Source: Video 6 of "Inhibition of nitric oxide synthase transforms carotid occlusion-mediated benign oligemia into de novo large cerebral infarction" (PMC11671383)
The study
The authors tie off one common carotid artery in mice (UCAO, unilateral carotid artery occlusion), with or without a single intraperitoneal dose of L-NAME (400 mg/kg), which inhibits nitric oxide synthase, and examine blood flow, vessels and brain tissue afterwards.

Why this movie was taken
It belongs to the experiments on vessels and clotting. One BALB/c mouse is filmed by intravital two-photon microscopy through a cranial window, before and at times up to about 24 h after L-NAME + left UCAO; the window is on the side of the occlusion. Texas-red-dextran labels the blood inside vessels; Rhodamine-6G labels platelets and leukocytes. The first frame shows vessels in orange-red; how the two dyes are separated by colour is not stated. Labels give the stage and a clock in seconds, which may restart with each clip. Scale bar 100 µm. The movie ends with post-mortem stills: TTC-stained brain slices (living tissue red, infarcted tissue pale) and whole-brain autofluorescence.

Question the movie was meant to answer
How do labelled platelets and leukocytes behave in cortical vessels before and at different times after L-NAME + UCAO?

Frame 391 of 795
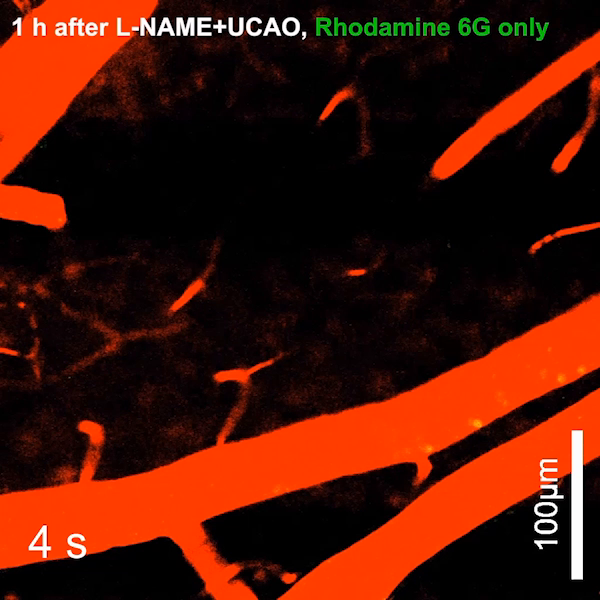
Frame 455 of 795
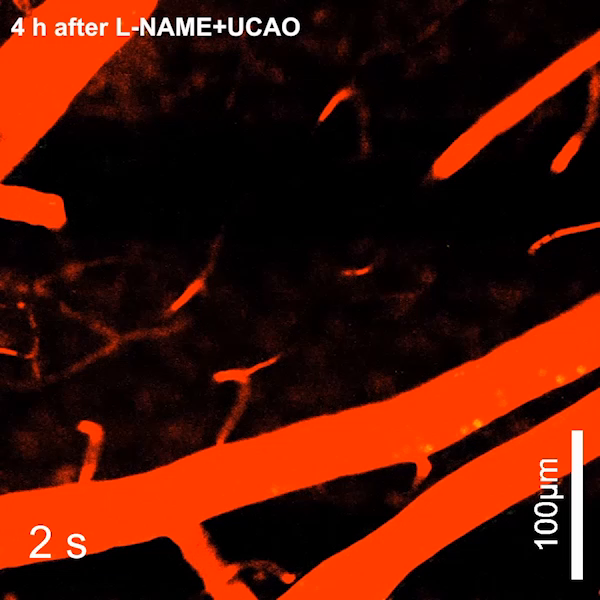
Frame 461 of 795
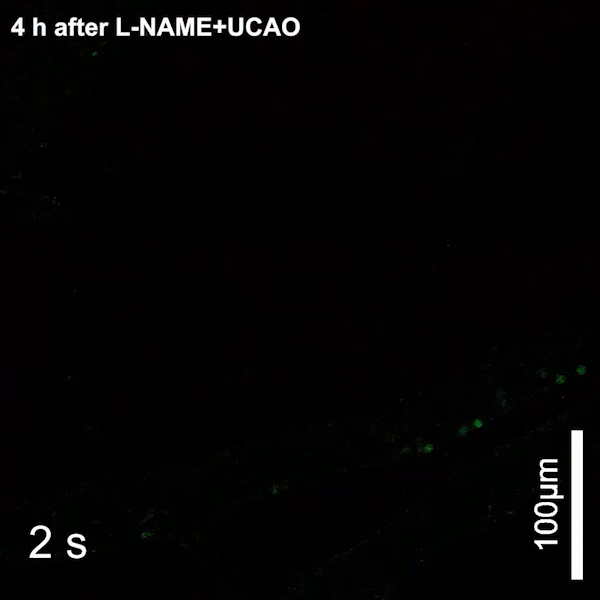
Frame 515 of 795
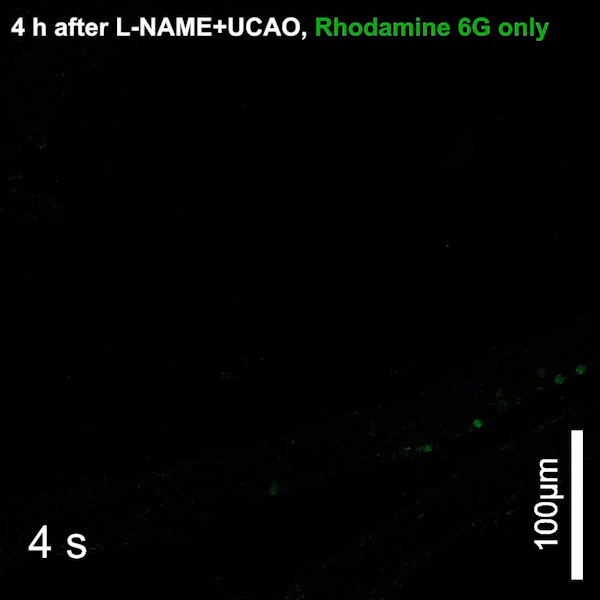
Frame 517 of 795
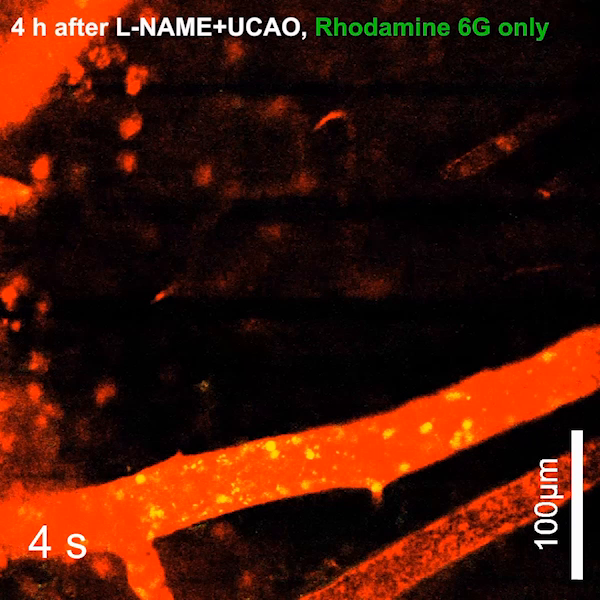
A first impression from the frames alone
Platelet/leukocyte retention is confined almost entirely to one of two adjacent large vessels. Seen: at 4 h about four bright Rhodamine-6G spots sit in the upper vessel. At 24 h roughly 20 larger spots and many fine specks sit there, while the lower vessel, tens of µm away in the same view, shows none clearly. Established: leukocytes attach mainly in venules. Inference: systemic NOS block and shared low inflow should reach both vessels, so the local vessel type or its flow sets where cells are held. The upper vessel is probably a vein, since a side branch appears to join it like a tributary. The retained cells may report venous endothelial activation and slow outflow rather than clotting on the supply side.

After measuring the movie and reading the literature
Sticky blood cells fill one of two neighbours
A day after carotid blockage plus nitric-oxide inhibition, labelled platelets and white cells are packed in one large brain-surface vessel, probably a vein, while its close neighbour is nearly bare; this fits the known preference of such cells for veins, and the neighbour may also have lost its blood flow.

Two points against the strongest reading come first. At 4 h the difference between the two vessels is small: 8 held spots against 1, which area alone would give about 7% of the time. And the numerical test for stopped blood in the bare vessel at 24 h did not separate it from other vessels (0.94 against 0.62-0.99).

When brain blood flow falls and nitric oxide production is blocked, white cells and platelets begin to stick to vessel walls. The first reader noticed that here they stick in one large surface vessel and not in its neighbour. At 24 h that is clear in this one mouse: 50 held Rhodamine-6G spots against 2, and 33 against 0 for brighter ones; measuring each vessel against its own background leaves 43 against 2. The neighbour has only a faint dotted lining on its walls.

Is the neighbour a fair comparison? At 4 h moving specks pass through both vessels at similar rates, so cells reach it. At 24 h its plasma dye has dimmed and it has narrowed, and red-cell-sized shadows look unmoved over a second. Its blood may have stopped. The 24 h picture may therefore mix where cells can attach with where they can still arrive.

Both other movies opened show a loaded and a nearly bare vessel at 4 h: 24 against 0 in Video S5, without vessel labels, and roughly 25 against 5 in Video S4, where the authors name the arteriole and venules (approximate masks).

The best reading is ordinary venous adhesion, with the upper vessel a vein and the lower an artery. That identity is inferred: no label exists and branch flow could not be read. The paper already places these cells in venules (Fig 5B, 5C) and its Fig 4C histology marks venous but no large arterial thrombi at 24 h, while its text also reports arteriolar and capillary microthrombi. The principle is in print elsewhere: after middle cerebral artery occlusion leukocytes interacted only with venules (PMC8818753).

That slow outflow or venous wall activation causes the retention is untested. In the upper vessel at 24 h even fine specks hardly move, so trapping in still blood or clot is possible. What is left is a side-by-side view of a cell-packed vessel and a bare, still-looking one in one mouse and one plane. It deserves a depth stack and artery labelling, not a claim.

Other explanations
1. Lost flow or dye delivery makes the lower vessel bare. Contributes at 24 h: about 55%; sole cause at 4 h: about 10%. For: dimmer dye, narrower lumen, stationary-looking silhouettes. Against: moving specks equal at 4 h; correlation-based standstill test did not separate it from other vessels. Dye re-injection timing not found in text read.
2. Both vessels are the same type, differing in local flow or injury: about 15%. Not excluded; no vessel label.
3. Cells on a lower-vessel wall outside the optical plane: about 10-15%. Against: silhouettes and wall dots are sharp. For: single plane.
4. Upper-vessel cells at 24 h are trapped in still blood or clot, not stuck to the wall: about 35%. For: fine specks barely move, 97% of texture variance is fixed, venous thrombi in Fig 4C. Against at 4 h: one cell moves while others stay.
5. Display scaling, bleed-through or bleaching: under 5%. Background-relative counts keep the difference (43 vs 2).

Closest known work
PMC8818753 (opened): nearest. R6G-labelled leukocytes after mouse MCA occlusion interacted 'exclusively in postcapillary venules', never significantly with pial arterioles (data not shown), rising from about 2 h to 5 h. Same: dye, pial bed, timing, venous restriction. Differs: reperfused MCA occlusion, no NOS inhibitor, to 15 h.
PMC11526934 (opened): preprint, two-photon; leukocyte adhesion measured on veins after stroke. Differs: diabetes, MCA stroke.
PMC11671383 (source, opened): cells in venules, venous thrombi without large arterial thrombi.
Search abstracts only: PMC3414823, PMC5768177 (NO loss promotes leukocyte adhesion).
Left as new: only the side-by-side 24 h view of a cell-packed vessel next to a bare, still-looking one, n = 1.

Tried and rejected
Loose masks merged the vessels and counted text; replaced. Texture correlation as a standstill test rejected: other vessels scored 0.89-0.99 and even a flowing arteriole 0.62. Kymographs for flow direction failed: few trackable cells, saturated dye, some centrelines off the vessel. Video S4 masks are hand-drawn and approximate. The 4 h difference as stand-alone proof rejected (P=0.07-0.13). One script failed on syntax. Search for a still artery beside a cell-packed vein found no direct match among the listed titles.

